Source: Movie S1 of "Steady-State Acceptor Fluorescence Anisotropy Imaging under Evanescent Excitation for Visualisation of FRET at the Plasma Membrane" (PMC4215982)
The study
The authors build a microscope that combines TIRF, which excites only a thin layer (roughly 100 nm) next to the coverslip, with polarisation-resolved imaging of FRET, and use it to follow a biosensor for the small GTPase Cdc42 in cultured human breast cancer cells.

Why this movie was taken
It is the intensity half of a live inhibitor experiment; a companion movie (S2) shows the anisotropy map, which is the FRET readout. HCC1954 cells transiently express Raichu-Cdc42 (mRFP1-PBD-Cdc42-eGFP-CaaX, targeted to the membrane), were serum starved for 24 h, and are imaged live in TIRF at 37°C. Time 0 is before addition of the Cdc42 inhibitor (ML141, 30 µM); later frames are after it. Single greyscale panel labelled "Intensity": total biosensor fluorescence, probably from the acceptor (mRFP1) channel, though this is not stated for the movie. Brightness here does not report Cdc42 activity. One frame every 5 min for 60 min, 200 ms exposure, clock printed. Axis numbers appear to be pixels; no scale bar.

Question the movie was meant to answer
What, if anything, happens to the cell's shape and fluorescence at the coverslip over the hour with the inhibitor?

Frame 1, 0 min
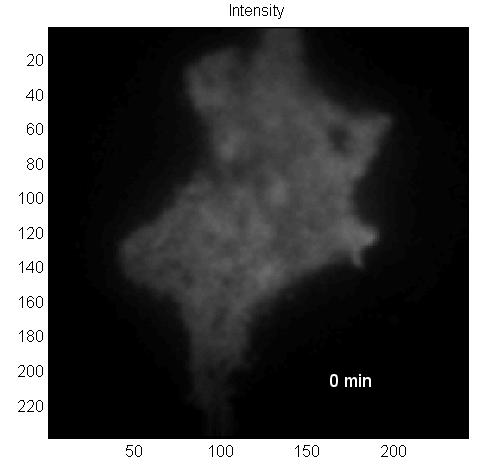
The ventral membrane of a HCC1954 breast cancer cell carries the Cdc42 sensor, held there by its CaaX lipid anchor. Cdc42 is a switch: exchange factors load it with GTP, GAPs promote hydrolysis back to GDP, and the active form recruits effectors that drive actin assembly, filopodia and polarity. In the sensor, GTP-bound Cdc42 binds the neighbouring PBD, changing FRET between eGFP and mRFP1. ML141 is known from other work to hinder nucleotide binding allosterically, so it should lower activity; that readout belongs to the anisotropy movie. Here, brightness reports how much sensor lies within about 100 nm of the glass, so it tracks cell footprint and membrane proximity.

Before the drug, the cell is well spread and attached despite serum starvation. Fairly even, finely mottled signal shows that most of its underside lies close to the glass. Several arms and pointed corners separated by concave edges suggest anchored corners with tension between them, though adhesions are unlabelled. One corner bears a short spike, either a filopodium or a retraction fibre. A small dark gap near another corner is probably membrane lifted off the glass, or a true hole. Brighter patches could be closer contact, folded membrane or sensor-bearing vesicles. One still frame cannot show which edges are moving.

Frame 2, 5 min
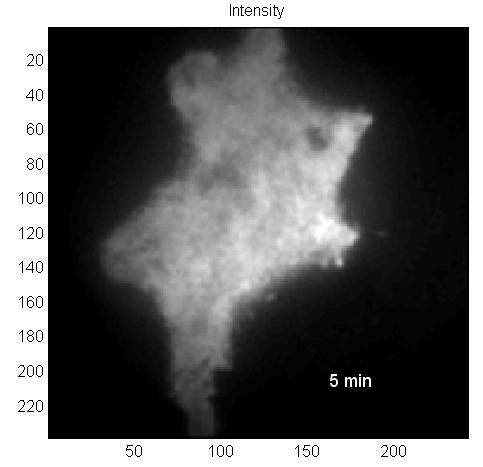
In the first minutes with ML141 the cell keeps its spread shape: its corners, concave edges, short spike and dark gap all hold their relative positions, so there is no sign yet of collapse or detachment. Losing Cdc42 activity need not dismantle existing adhesions this quickly. The whole outline is displaced together, as expected if the dish moved during drug addition, not if the cell crawled.

Sensor signal rises unevenly across the ventral membrane: a little over twofold in the cell body and about 2.6-fold at the spiked corner, but less than twofold in the rounded lobe, its neighbouring arm and the opposite corner. New synthesis and mRFP1 maturation are too slow to explain this. The brighter patches of the first frame also lose about half their contrast, leaving a finer mottle, while the cell's edges do not become sharper. Altered evanescent illumination, reaching a different depth and weighted toward one side, therefore probably accounts for much of the rise; closer membrane apposition or sensor delivery to the surface could contribute. The persisting gap supports a stable local lift or hole. Faint specks beyond the edge may be membrane remnants or fine processes, previously too dim to see.

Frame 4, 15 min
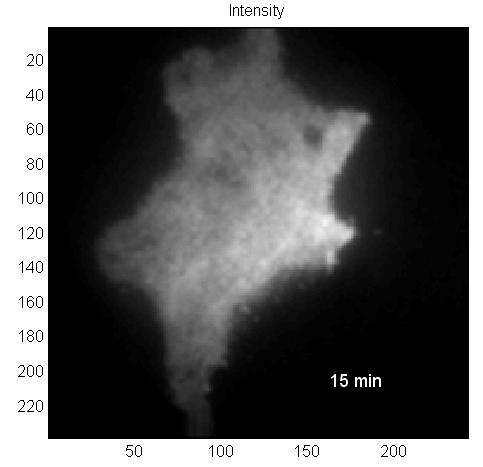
Through 15 min with ML141 the cell keeps its spread, multi-armed footprint, so its attachments evidently still resist contractile tension. Any reshaping is local. The concave edge between the gap-bearing corner and the spiked corner draws in slightly, beyond the small shift shared by the whole cell, and the short process beside the spiked corner stands out more distinctly. Membrane pulling back around an anchored strand would produce this, which favours a retraction fibre over a newly growing filopodium, though neither is proven. The dark gap keeps about the same size and depth of contrast, so its margins are stable over these minutes.

Sensor signal edges up to a peak on the spiked-corner side at 10 min, while the lobe, its neighbouring arm and the opposite corner are already dimming; by 15 min it has fallen across the cell, with those extremities dimmest. With the footprint almost unchanged, wholesale detachment is unlikely. Opposite changes in different regions at 10 min point to shifting illumination or focus more than to uniform bleaching; slight membrane lifting or internalisation of sensor remains possible. Cdc42 inhibition cannot be inferred from this dimming.

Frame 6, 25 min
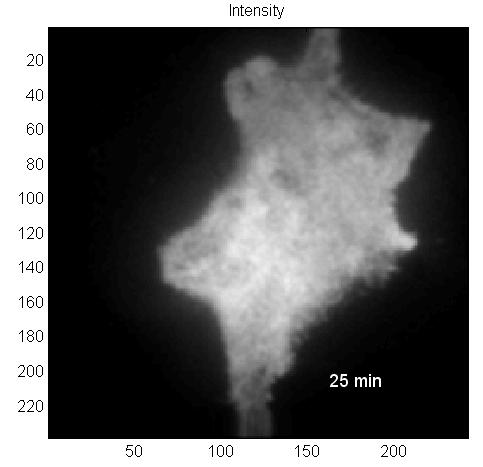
Under ML141 the cell stays spread and keeps its anchored corners, but its margin beside the spiked corner pulls back and is then refilled. By 20 min the short process there has faded and the edge next to it has drawn in, leaving a row of dots beyond the margin. By 25 min a fringe of short, fine processes occupies that zone, bringing the edge back to about where it lay at 15 min, with no clear net advance. The dots were therefore probably contact points or strands left as the margin withdrew, later reconnected or made visible again. The refilling could be protrusion or raised membrane settling onto the glass. In endothelial cells ML141 reduces filopodia-like microspikes [PMC4528263], but formins and Rac can drive protrusion without Cdc42.

The dark gap fades to a faint patch, perhaps because lifted membrane settles, although sealing or a change of focus would look similar.

The cell's shared displacement between 20 and 25 min is too abrupt and coherent for crawling. Sensor brightness recovers across the cell by 20 min, so bleaching cannot be the main reason for the preceding dimming. By 25 min it has shifted from the spiked corner toward the opposite side, so changed illumination or focus probably dominates, and may also exaggerate the fringe.

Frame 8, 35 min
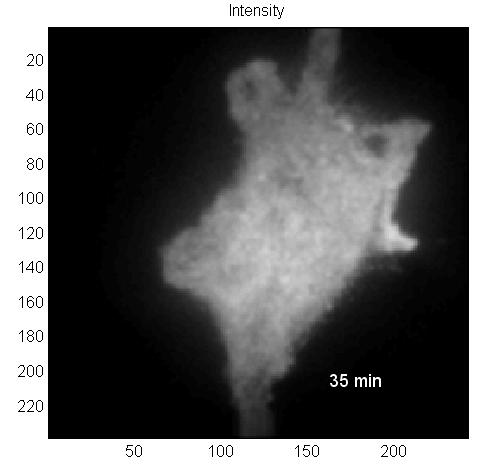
The cell now draws its edges inward between corners that stay put, so contractile pull is winning over protrusion along the free margins while the corner attachments hold. The notch between the rounded lobe and the neighbouring arm begins to open by 30 min and is deep by 35 min. The margin from that arm to the gap-bearing corner also pulls back, leaving faint strands, probably retraction fibres, and a bright spot that may be folded membrane. Beside the spiked corner the edge has already withdrawn well inside its 25 min position by 30 min, and the fringe shrinks to faint remnants, so any protrusion there was short-lived.

The spiked corner stays bright, but by 35 min a dim band separates it from the cell body, suggesting membrane lifting or thinning behind a firmly held tip. The dark gap returns sharply, so its earlier fading was not lasting settlement or sealing.

Reduced Cdc42-driven actin assembly could permit this retraction, but starvation or light stress could too. Sensor signal in the body is at its highest so far at 30 min, then drops by about 15% by 35 min; bleaching, focus or partial lifting could explain the drop.

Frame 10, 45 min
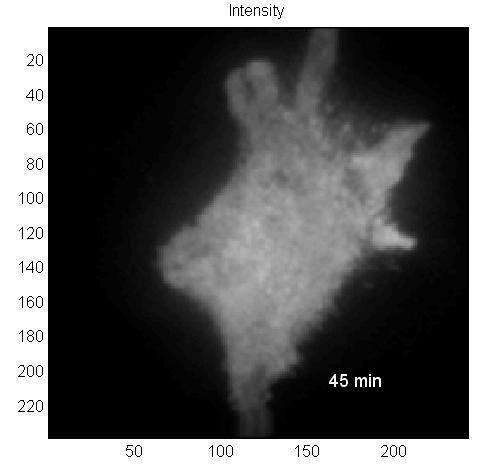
The cell's retraction speeds up on the side carrying the gap-bearing and spiked corners, while the corner tips stay anchored. By 40 min the outer rim of the dark gap has given way, so the gap opens onto the cell's exterior. By 45 min the margin toward the neighbouring arm has drawn in deeply, reducing that corner to a narrow wedge. Specks and faint strands in the vacated zone are probably retraction fibres and membrane left at old attachment sites, although lifted membrane with a few remaining contacts would look similar.

The spiked corner loses the band of signal that ran along the concave edge, and a dark line now nearly isolates its bright tip. Its link to the body has probably thinned or lifted beyond the evanescent field; severing is not shown.

Contraction against persistent adhesions, with too little protrusion to refill the edges, fits reduced Cdc42 signalling but does not prove it. Further dimming across the cell remains ambiguous between bleaching, focus and lifting.

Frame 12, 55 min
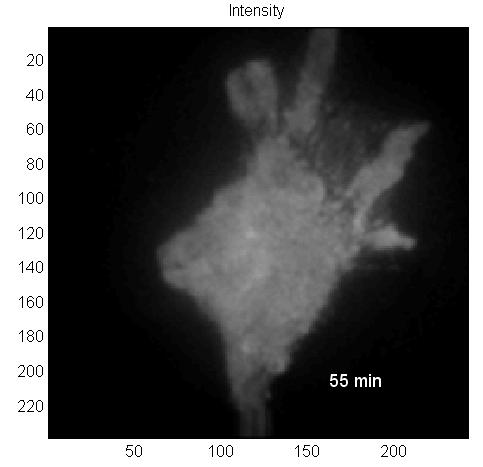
The cell body is now contracting away from its own attached extremities, and the retraction has spread from the gap-bearing corner to the rounded lobe and neighbouring arm. By 50 min the gap-bearing corner has narrowed to a strip joined to the body by a bright neck. By 55 min the lobe keeps its far end in place and the arm still runs out of view along the same line, but the bases of both are nearly cut off from the body by dark membrane-poor zones and thin strands. Adhesions along these extremities probably resist actomyosin pull while the membrane between them thins or lifts. Faint, streaky signal in the vacated area fits retraction fibres or membrane just leaving the evanescent field; continuity above it is invisible here.

Fine strands join the spiked tip to the body at 50 min, supporting thinning over severing. The opposite corner barely moves, so contact loss is regional, not general detachment. Weak protrusion under ML141 could contribute, but without an untreated cell, light stress remains possible. Further dimming by 55 min stays ambiguous.

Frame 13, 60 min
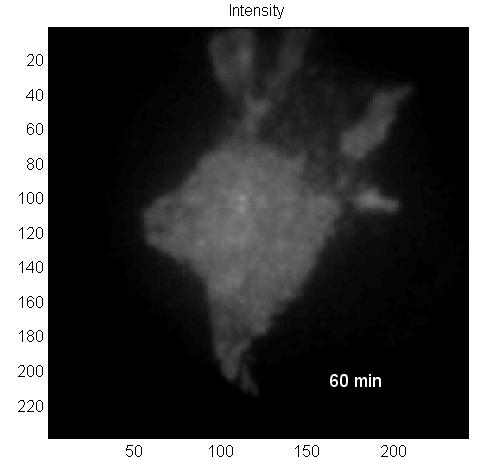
The cell body keeps pulling away from its anchored extremities, and loses more contact on that side in these five minutes than in any earlier interval. The whole cell is displaced together, the spiked tip, gap-bearing corner and opposite corner keeping their spacing, so this is stage or sample drift, not crawling. Relative to those corners, the base shared by the rounded lobe and neighbouring arm narrows to a short strand. The bright neck of the gap-bearing corner fades to a faint remnant, leaving that strip almost an island, and the spiked tip is separated by a wider dark gap. Stable tips with vanishing bridges suggest adhesions outlasting actomyosin pull; the bridges may still run above the evanescent field, so severing is unproven. The far ends of the lobe and arm lie out of view and cannot be judged.

The opposite corner and the long margin toward the tapering arm barely change, so contact loss stays regional. The tapering arm's forked end is now in view, which does not show retraction; the part of the arm visible before keeps its width.

Over the hour, footprint loss was late and local, roughly a tenth by 55 min and 15 to 25% by 60 min, depending on how dim membrane is counted. That fits ML141 weakening protrusion, but without an untreated cell, starvation or light damage remain possible. Continued dimming still cannot report Cdc42 activity.

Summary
The breast cancer cell holds its spread shape by balancing adhesion, contractile pull and actin-driven protrusion, which Cdc42 normally helps to supply. The CaaX-anchored sensor, excited only near the glass, shows where the ventral membrane lies close to it. Before ML141 (0 min) the cell is broadly attached, with anchored corners and one small dark gap. Through 15 min the footprint barely changes, although the signal more than doubles in the body and then dips. Beside the spiked corner the margin draws in at 20 min, is refilled by a fringe of fine processes at 25 min, and withdraws again from 30 min, as free edges draw inward between fixed corners. By 40 to 45 min the gap has opened outward, the neighbouring margin has drawn in deeply and the spiked tip is nearly isolated. From 50 to 60 min the body withdraws from the rounded lobe, neighbouring arm and both corners, fastest in the last five minutes. The two corner tips remain as stable, thinly bridged or nearly isolated islands. Adhesions there probably outlast actomyosin pull.

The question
The movie answers partly. The cell keeps its shape through 15 min, draws in its edges by 35 min, and loses much ventral contact on one side by 45 and 60 min, while the opposite corner and the visible tapering arm hold. Brightness in the body rises at once, dips at 15 min, recovers to its highest level at 30 min, then declines through 60 min, so bleaching alone cannot explain its course; focus and illumination also contribute, and falling FRET could too if the acceptor channel was recorded. Shape change is clear; its cause is not, because there is no untreated cell. Cdc42 activity cannot be read here. In the companion map, average anisotropy rises from about 0.07 to 0.24, roughly half of it by 25 min and thus before most of the retraction. In this kind of sensor, GTP-bound Cdc42 raises FRET and depolarises the acceptor [PMC3323588], so the rise fits falling activity. That order fits a Cdc42 effect without proving it, because illumination changed meanwhile.

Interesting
First, the dark gap present before the drug lies at the base of a corner that later comes away, and its rim gives way at 40 min. It could mark weak adhesion where contact loss starts. My confidence is low to moderate, from one site. Labelled paxillin with a volume membrane dye would test this.

Second, the spiked tip and gap-bearing corner keep their spacing while their bridges vanish, suggesting long-lived adhesions under tension. I am fairly sure of the pattern, but not whether the bridges break or lift. Combined TIRF and confocal imaging would distinguish these; blebbistatin should slow separation if myosin drives it.

Third, the cell shows a transient fringe at 25 min despite the inhibitor, where its margin had just drawn back. It could be Cdc42-independent protrusion, incomplete inhibition or membrane settling onto the glass. My confidence is low, because focus or illumination changed then. Labelled actin under focus lock, with vehicle controls and formin or Rac inhibitors, would test it.

